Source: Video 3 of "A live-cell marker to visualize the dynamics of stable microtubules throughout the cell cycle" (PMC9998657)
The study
The authors build a fluorescent probe from human kinesin-1 (residues 1–560) with the G234A "rigor" mutation, which makes the motor unbind from microtubules very slowly, fused to two copies of mNeonGreen. They test which microtubules it marks in living cultured cells and whether it disturbs them.

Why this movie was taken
It is a longer, slower recording that follows a shorter one of a few minutes. A U2OS cell (human cell line) expresses the probe together with mCherry-tubulin, which reports all microtubules; cells with low probe expression were chosen. No drug treatment is mentioned for this movie. TIRF microscopy, so only the region near the coverslip is seen. Two side-by-side panels in inverted contrast (dark = signal): left appears to be the probe and right mCherry-tubulin, judging from the caption order and appearance, as no channel labels are visible. One frame every 30 s for 30 min; clock in min:s. No scale bar is visible in the frames.

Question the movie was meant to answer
Over tens of minutes, what happens to the microtubules that carry the probe, compared with the whole microtubule network?

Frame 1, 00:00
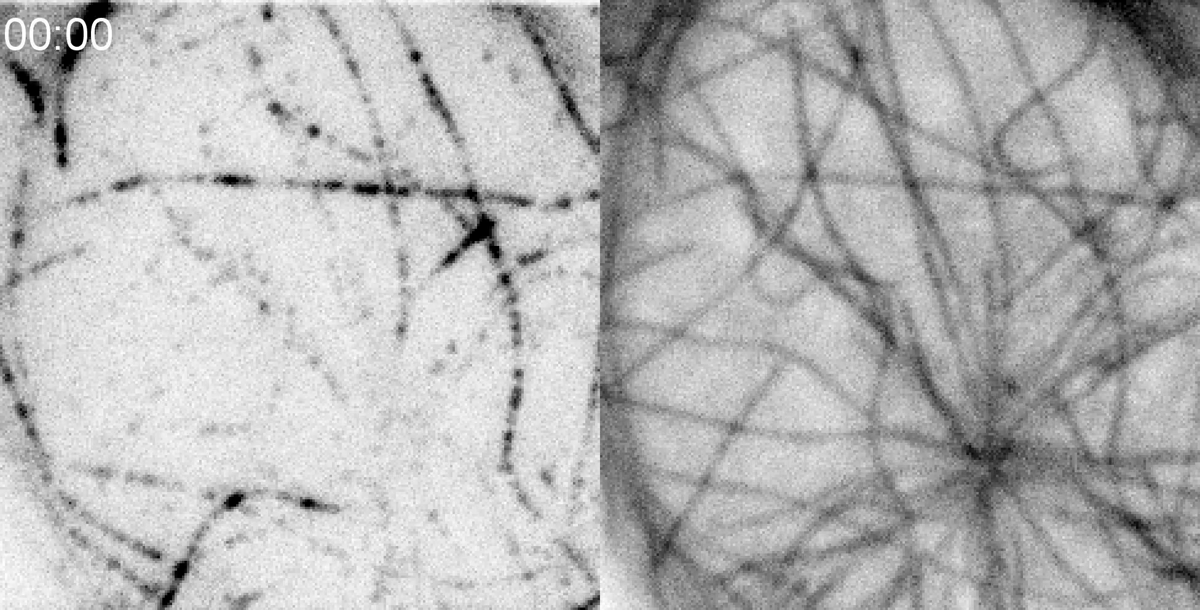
This U2OS cell's microtubules are hollow polymers of αβ-tubulin, and most such polymers in cultured cells switch between growth and abrupt shrinkage within minutes. A minority can persist much longer, often carrying modifications such as acetylation or detyrosination. Earlier work shows that kinesin-1 favours this stable class. The G234A motor still binds the lattice but releases very slowly, so it should act as a marker that hardly walks. The recording tests whether the microtubules it marks outlast the rest of the network.

At the start, the probe already occupies only a subset of microtubules. mCherry-tubulin shows a dense array radiating from a focus, probably the centrosome, yet most of those radial microtubules carry little probe. The strongest probe signal instead follows a few long or curved tracks, including one that crosses the cell without pointing at the focus. Its tubulin counterpart is faint, so probe binding does not simply follow the amount of tubulin. The beaded signal suggests sparse, uneven motor binding, as expected at low expression. The densest cluster lies where tracks cross, so overlapping microtubules may contribute there.

One frame shows selectivity but not lifetime; the probe could be reading lattice state, modifications or local clustering.

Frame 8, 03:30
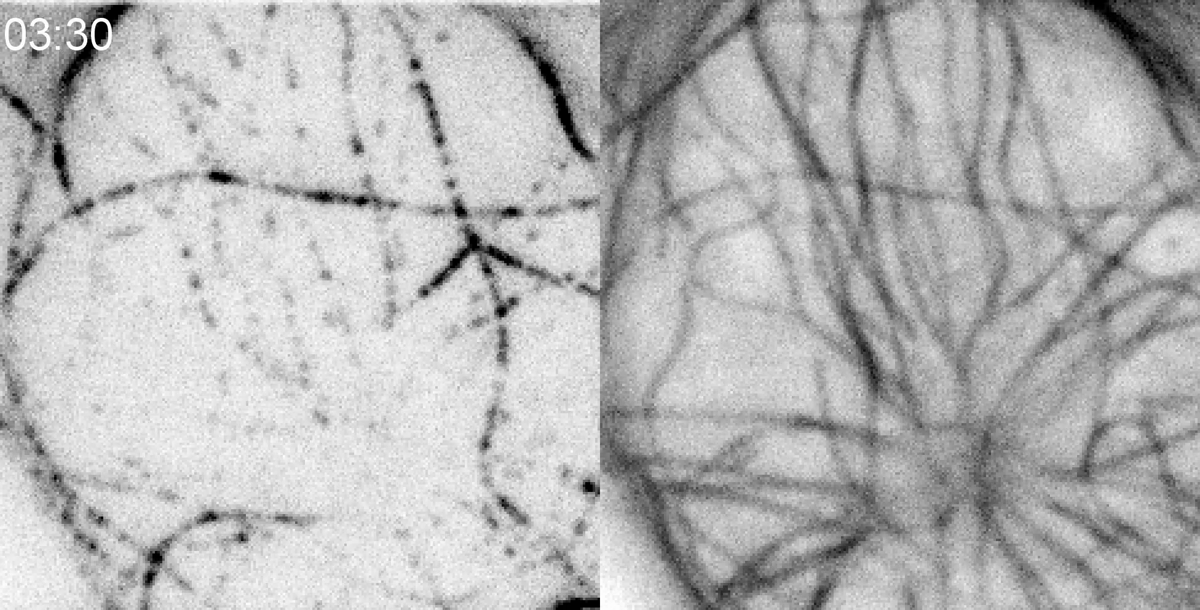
The network is splitting into two behaviours. Most microtubules rearrange within one or two 30 s intervals: in mCherry-tubulin, the loop near the upper edge is gone by 01:00, and radial and peripheral filaments keep changing course. This fits dynamic instability plus bending and sliding, though filaments leaving the thin TIRF layer would also vanish. The tight radial focus becomes diffuse by 02:30, perhaps because the centrosome shifted or tilted.

The strongly probe-marked microtubules, by contrast, persist. The cross-cell track, the long curved track and the hooked one near the lower edge can all be followed throughout, and the cross-cell track's tubulin counterpart remains faint but present. They are not rigid: the cross-cell track bows and its marked part now reaches the cell edge, while a second densely marked arm appears at the crossing. Growth, new binding or movement into the TIRF layer could explain these additions.

Weakly marked, beaded tracks come and go, so the persistence belongs mainly to the heavily decorated microtubules. Whether the probe selects stability or contributes to it remains open.

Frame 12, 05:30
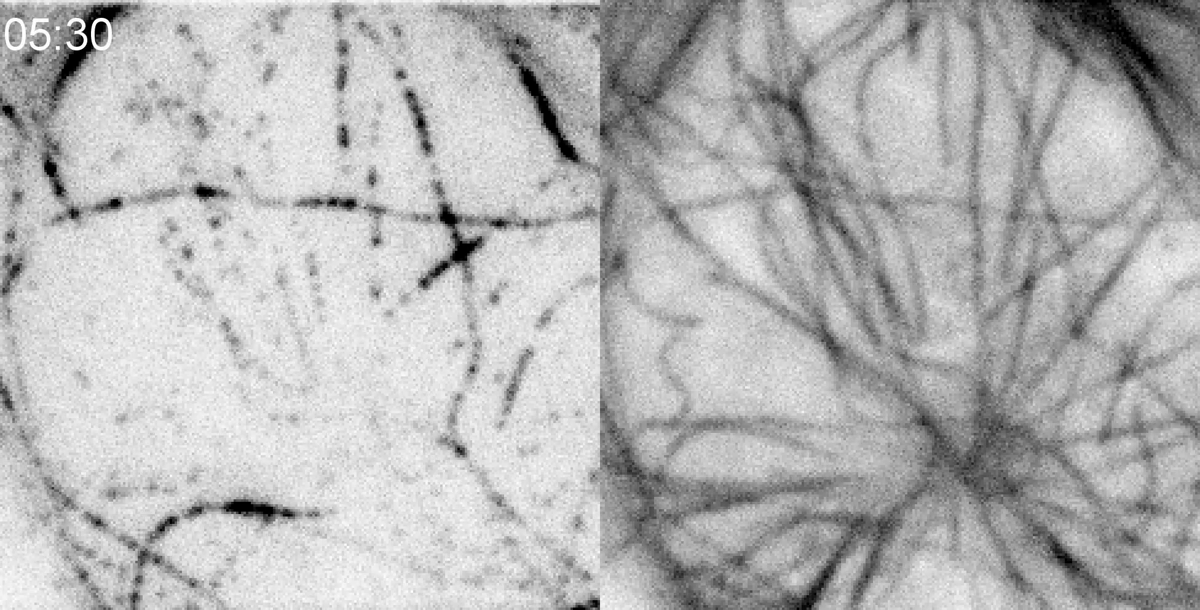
The unmarked network keeps reorganising, while the main probe-bearing microtubules survive with local losses. In mCherry-tubulin, radial microtubules gather into one thick diagonal bundle by 04:30, then splay apart within 30 s, probably through sliding and lateral transport by motors. That bundle has about four times the tubulin signal of the cross-cell track but less than a third of its probe, further evidence that tubulin density does not dictate binding. The radial focus tightens again by 05:00, so its earlier blurring was reversible, consistent with centrosome movement or tilt.

The cross-cell, long curved and hooked tracks remain traceable as they bend, and the curved one acquires a kink in its lower part. Yet probe binding does not guarantee permanence: the cross-cell track loses its stretch near the cell edge between 04:00 and 05:00, and the marked arm running outward from the crossing breaks up at 04:00, leaving only a detached distal piece at 04:30. Shrinkage, sliding into the crossing or exit from the TIRF layer could explain these losses. The earlier link between heavy decoration and persistence therefore holds for whole tracks, not every segment.

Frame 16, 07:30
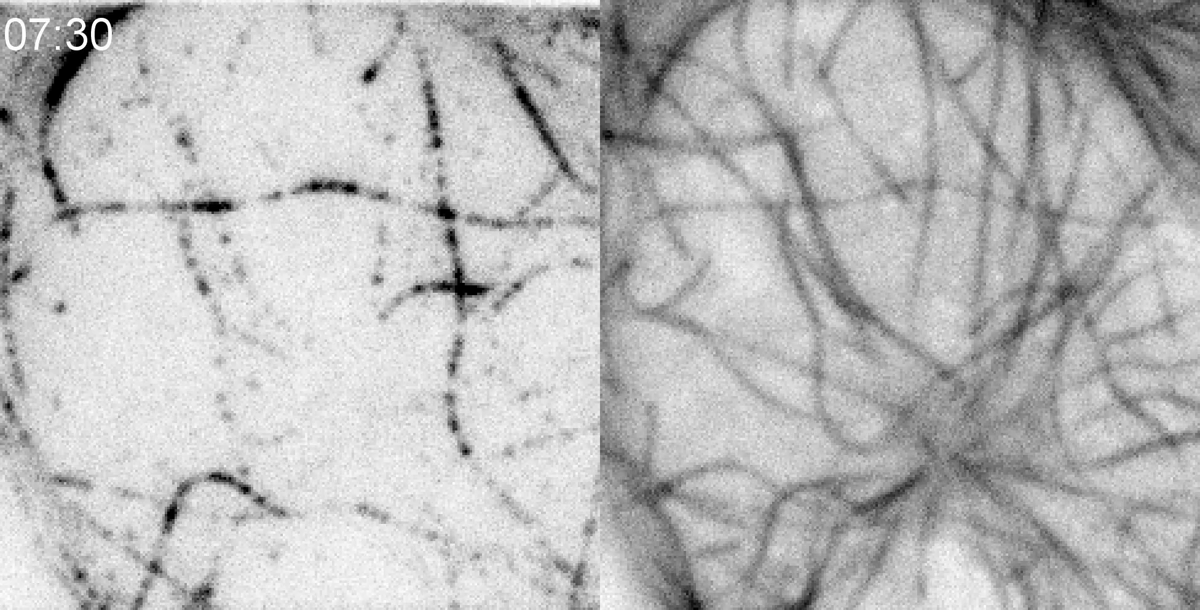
The long-lived, probe-marked microtubules are being bent and pushed about without breaking down. The cross-cell track stays nearly straight until 07:00, then its middle bulges within 30 s; mCherry-tubulin shows the same bulge, confirming that both channels follow one filament or thin bundle. The hooked track similarly folds from a flat arm into a sharp arch by 07:00. Such buckling probably reflects compression by motors, neighbouring filaments or organelles. The dense segment below the crossing also swings from oblique to nearly transverse and shifts along the long curved track, so it is mobile. A fainter beaded tail continues past its inner end from 06:30, so it is probably the densely marked part of a longer microtubule.

Meanwhile, tubulin-labelled radial filaments are repeatedly replaced or rerouted; a sharply angled pair visible at 07:00 is gone by 07:30. Persistence is still not universal among marked tracks: a rod beside the curved track disappears by 06:30, and a short upper track draws back by 07:30. Depolymerisation, sliding or exit from the TIRF layer could explain either loss.

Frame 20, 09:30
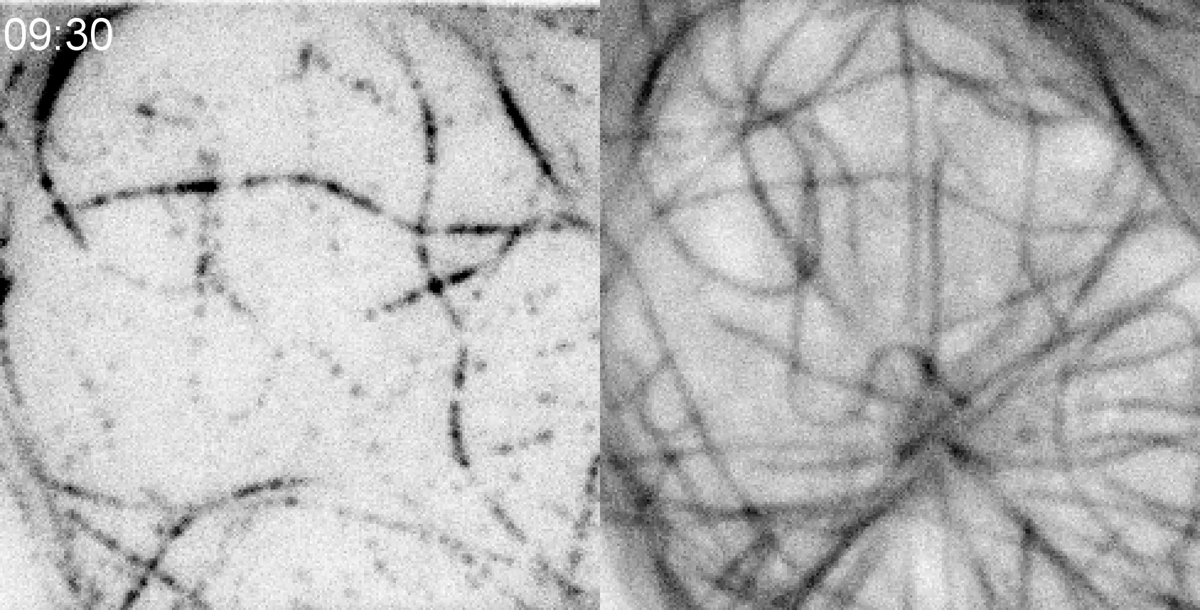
The marked microtubules absorb deformation and recover, while most of the tubulin-labelled array around them is rerouted again. The hooked track relaxes from a sharp arch at 07:30 into a gentle curve by 09:30, and the cross-cell track's local bulge spreads into a broad arch that mCherry-tubulin also follows. This fits flexible polymers easing as compressive forces change, with no visible break at the bends. The long curved track kinks and shows a gap near the crossing at 08:30, but is again traceable by 09:00, so a brief gap need not mean depolymerisation; part of it probably left the TIRF layer.

Beyond the crossing, the cross-cell track becomes straighter and more densely marked between 09:00 and 09:30, just as the outer end of the transverse segment, drawn out into a marked arm, swings up to meet it near the cell margin. Overlap may therefore explain the gain better than fresh probe binding. The short upper track, still present at 09:00 despite its earlier retraction, is no longer recognisable at 09:30. In mCherry-tubulin, the thick diagonal bundle disperses; one loop appears beside the focus, and another, U-shaped and lightly beaded with probe, hangs below the cross-cell track from 09:00.

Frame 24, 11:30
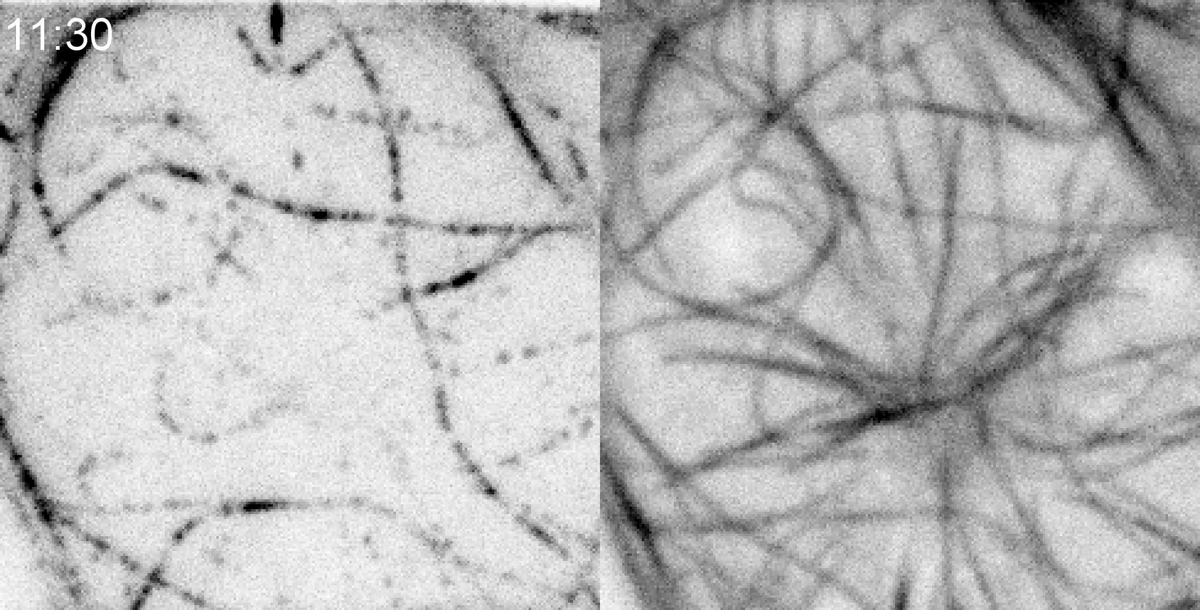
The heavily marked microtubules outlast another round of bending, while the tubulin-labelled array around the focus is redrawn. The cross-cell track survives as its broad arch shifts into a sharper peak near one end and the rest straightens through the crossing. The long curved track takes on a stepped kink at 11:00, then straightens within 30 s into a smooth curve marked about as far toward the lower margin as at 08:00. Its end therefore did not need to grow; return to the TIRF layer is the simpler reading. In mCherry-tubulin, the loop beside the focus is gone by 10:00, and the compact star becomes a transverse, bow-shaped bundle by 11:30, probably through motor-driven sliding combined with turnover.

The lightly beaded, U-shaped loop opens into a hook that persists throughout. Until 11:00 it looks continuous with the beaded track descending from the cross-cell one, and a tubulin filament follows the same path, so both are probably one looped microtubule. Some lightly decorated microtubules therefore also last minutes, softening my earlier contrast with heavily marked ones. The upper part of that track breaks into scattered pieces by 11:30. At 11:30 a very densely marked rod pokes in at the upper edge of the view, with a beaded V just ahead of it.

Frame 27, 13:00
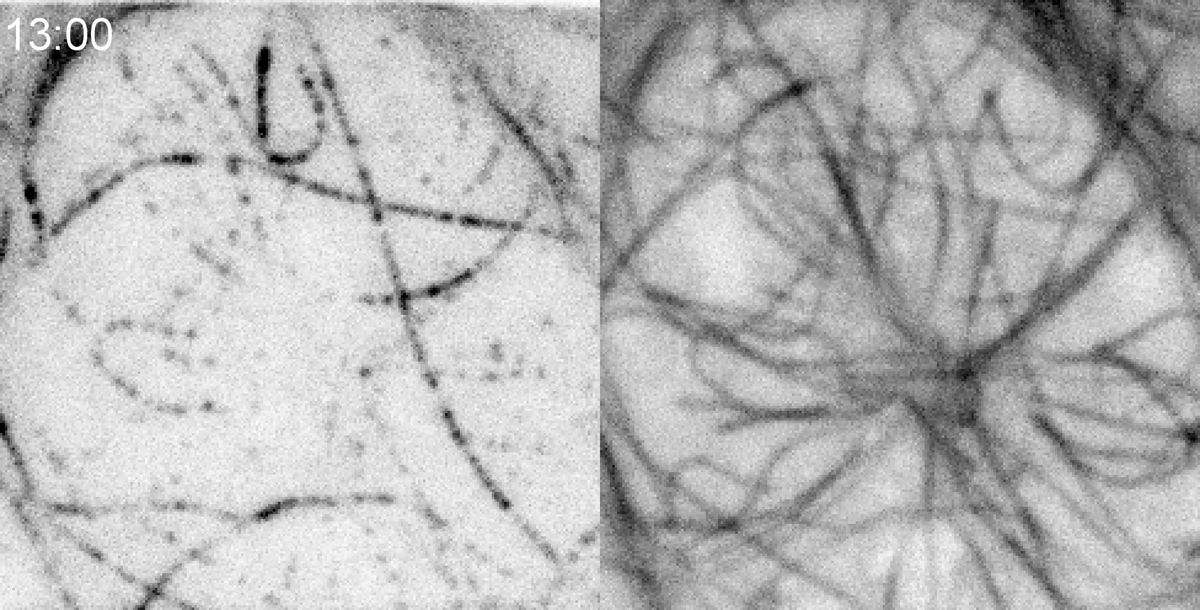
Probe-marked microtubules are now being carried through the cell as well as bent. The dense rod at the upper edge extends inward by 12:00, and the beaded V ahead of it tightens into a hairpin around its tip by 12:30. By 13:00 the rod's rear end has entered view and its front runs into the hairpin. A densely decorated stretch moving as a unit suggests sliding and folding, probably motor-driven, rather than tip growth alone.

The long curved track loses its middle at 12:00, where only a faint blurred trace remains, yet is continuous and nearly straight by 13:00. This second rapid recovery strengthens the case that such gaps reflect exit from the TIRF layer. The cross-cell track relaxes to a smooth arch, and the hooked track also survives. The faint beaded hook persists too, shifting sideways with a matching tubulin loop at 12:00 and 12:30, so lightly marked microtubules can last.

In mCherry-tubulin, the transverse bundle breaks up between 12:00 and 12:30, and by 13:00 filaments radiate from a compact focus again.

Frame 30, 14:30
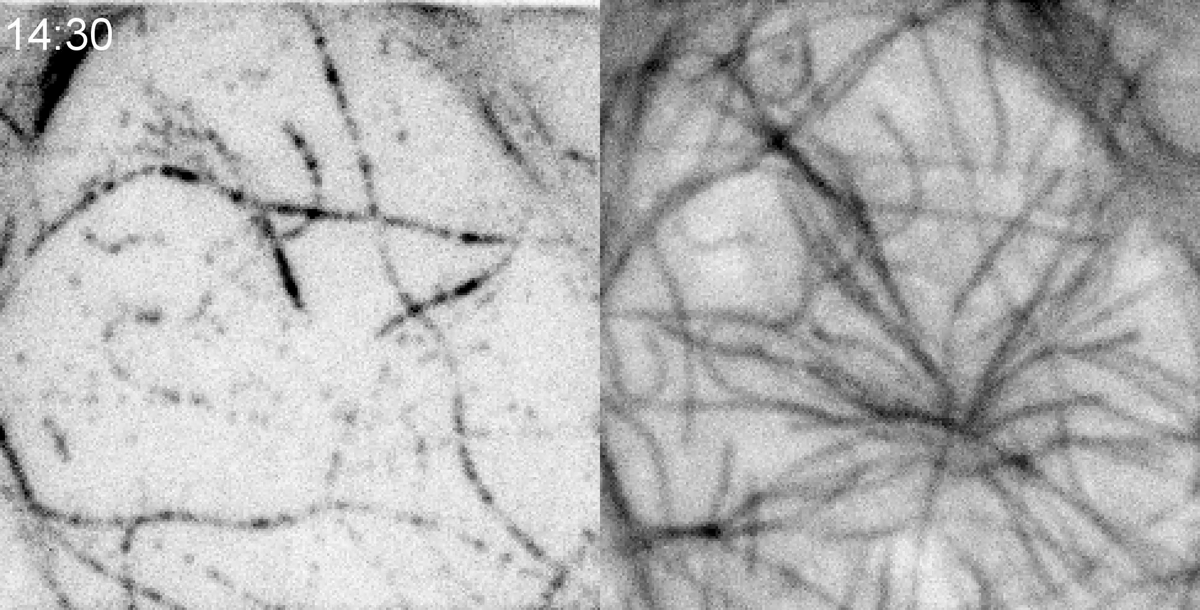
A probe-marked microtubule segment is being hauled through the network as a unit. The dense rod from the upper edge meets the cross-cell track by 13:30, where that track is pulled into a sharp dip. The rod straddles it at 14:00 and lies largely beyond it by 14:30, while the cross-cell track springs back without visible breakage. The rod's rear moves inward with its front, which supports sliding over tip growth alone. Its beaded companion arm trails behind and still curves toward it, probably as the other limb of one folded microtubule. At 14:30 the rod lies along a thick tubulin-labelled radial bundle and has moved toward the focus, so a minus-end-directed motor such as dynein could be pulling it, though the rod's own polarity is unknown.

The long curved track buckles below its crossing, and the hooked track flattens again; both survive, as does the faint beaded hook. Meanwhile, the tubulin focus shifts and its surrounding filaments are rearranged.

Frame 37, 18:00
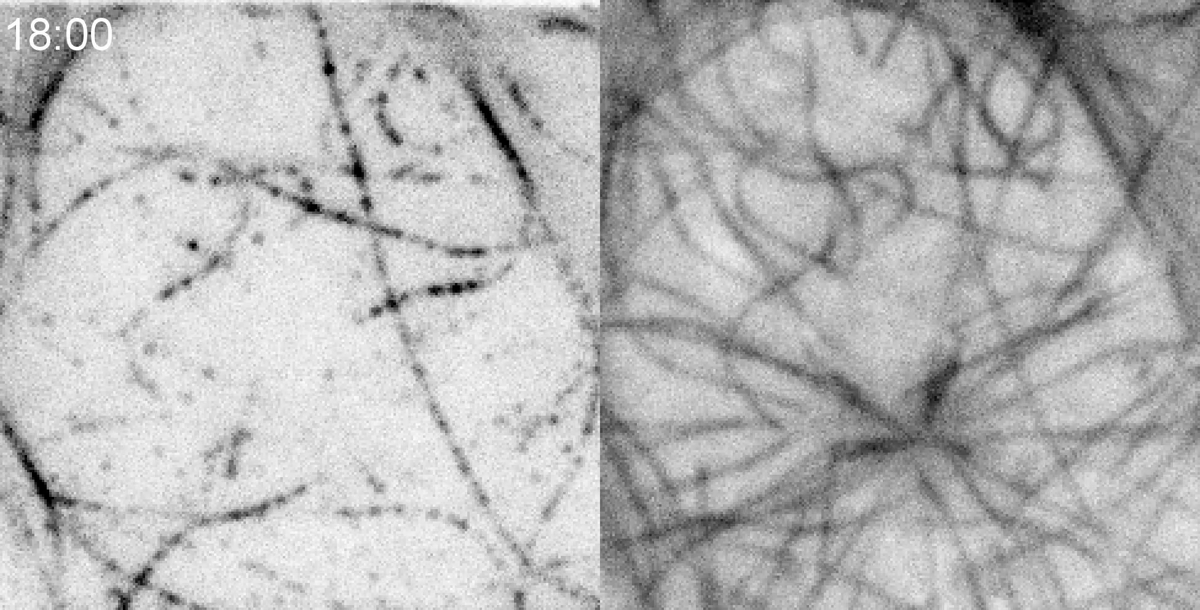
The travelling microtubule segment leaves the cross-cell track and moves deeper into the cell, while the main probe-marked tracks persist. Its dense part is clear of that track by 15:30, curls into a tight arc by 16:30, looks shorter and straight at 17:00, and is only a short, faint line at 18:00. Shortening or tilting out of the TIRF layer could explain the fading. It passes beside the tubulin focus rather than reaching it, which weakens my suggestion of a simple pull toward the centrosome.

A beaded U-shaped loop forms above the cross-cell track by 15:30, straightens across it at 17:30, and is gone from that region at 18:00. It was probably pulled inward too, as a curved beaded piece now lies below the crossing.

The long curved track straightens, and the cross-cell and hooked tracks survive with shifting probe density. The faint beaded hook dims and shifts but can still be traced at 18:00, now apparently leading into the curved beaded piece. In mCherry-tubulin, the thick radial bundle kinks at 15:00 and splays by 15:30; later, filaments above the focus thin out.

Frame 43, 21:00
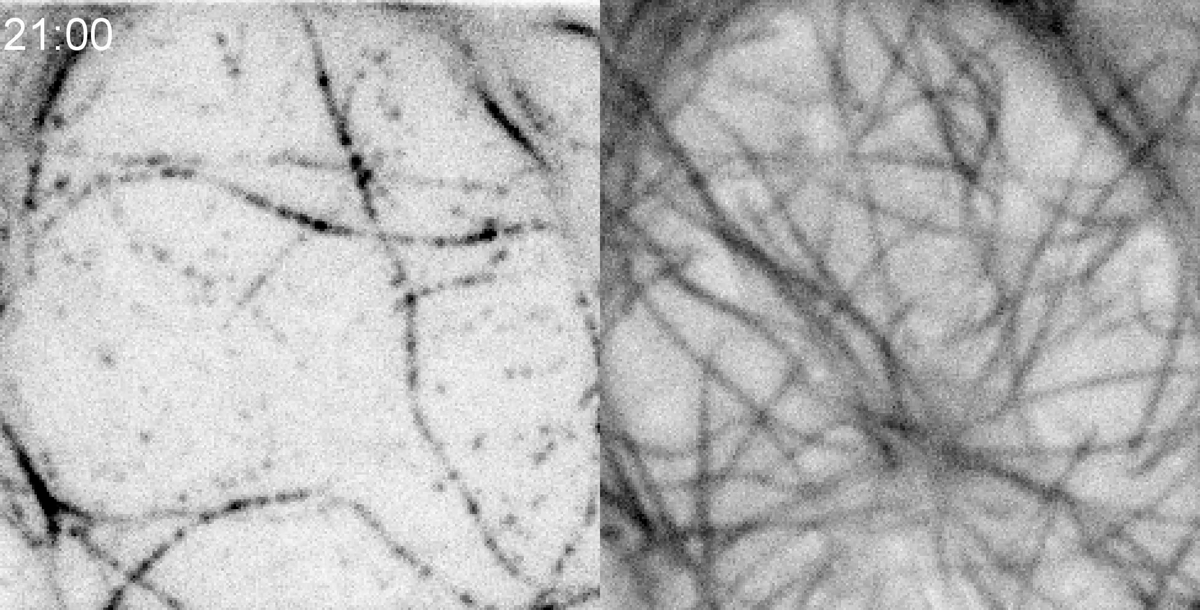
The main probe-marked microtubules persist past 20 minutes, while the mCherry-tubulin array keeps being regrouped. A thick radial bundle lasts until 19:30, loosens by 20:00, and a steeper one occupies its sector at 21:00. Neither carries much probe.

The travelling rod is not lost. At 19:30 it returns as a compact spot as bright as before it faded, is still there at 20:00, and has nearly gone by 20:30. This brief, foreshortened return fits a rod tilting out of the TIRF layer better than depolymerisation. From 18:30 the faint hook runs on from the curved beaded piece and at 19:30 almost reaches the rod, so they may be one looped microtubule, though overlap could look the same; only traces remain by 21:00.

The cross-cell track keeps its arch, and from about 20:00 a fainter beaded filament with its own tubulin line runs alongside it. The hooked track runs into the beaded arch beside it at 21:00, as at 08:30 and 11:30, through overlap, growth or re-entry into the TIRF layer. The long curved track stays straight until 20:00, then steps sideways at 20:30 where the transverse segment meets it; that contact probably transmits force. The segment itself dims, by motor release or tilting. A beaded curl crosses the long curved track between 18:30 and 19:30 and is gone by 20:30.

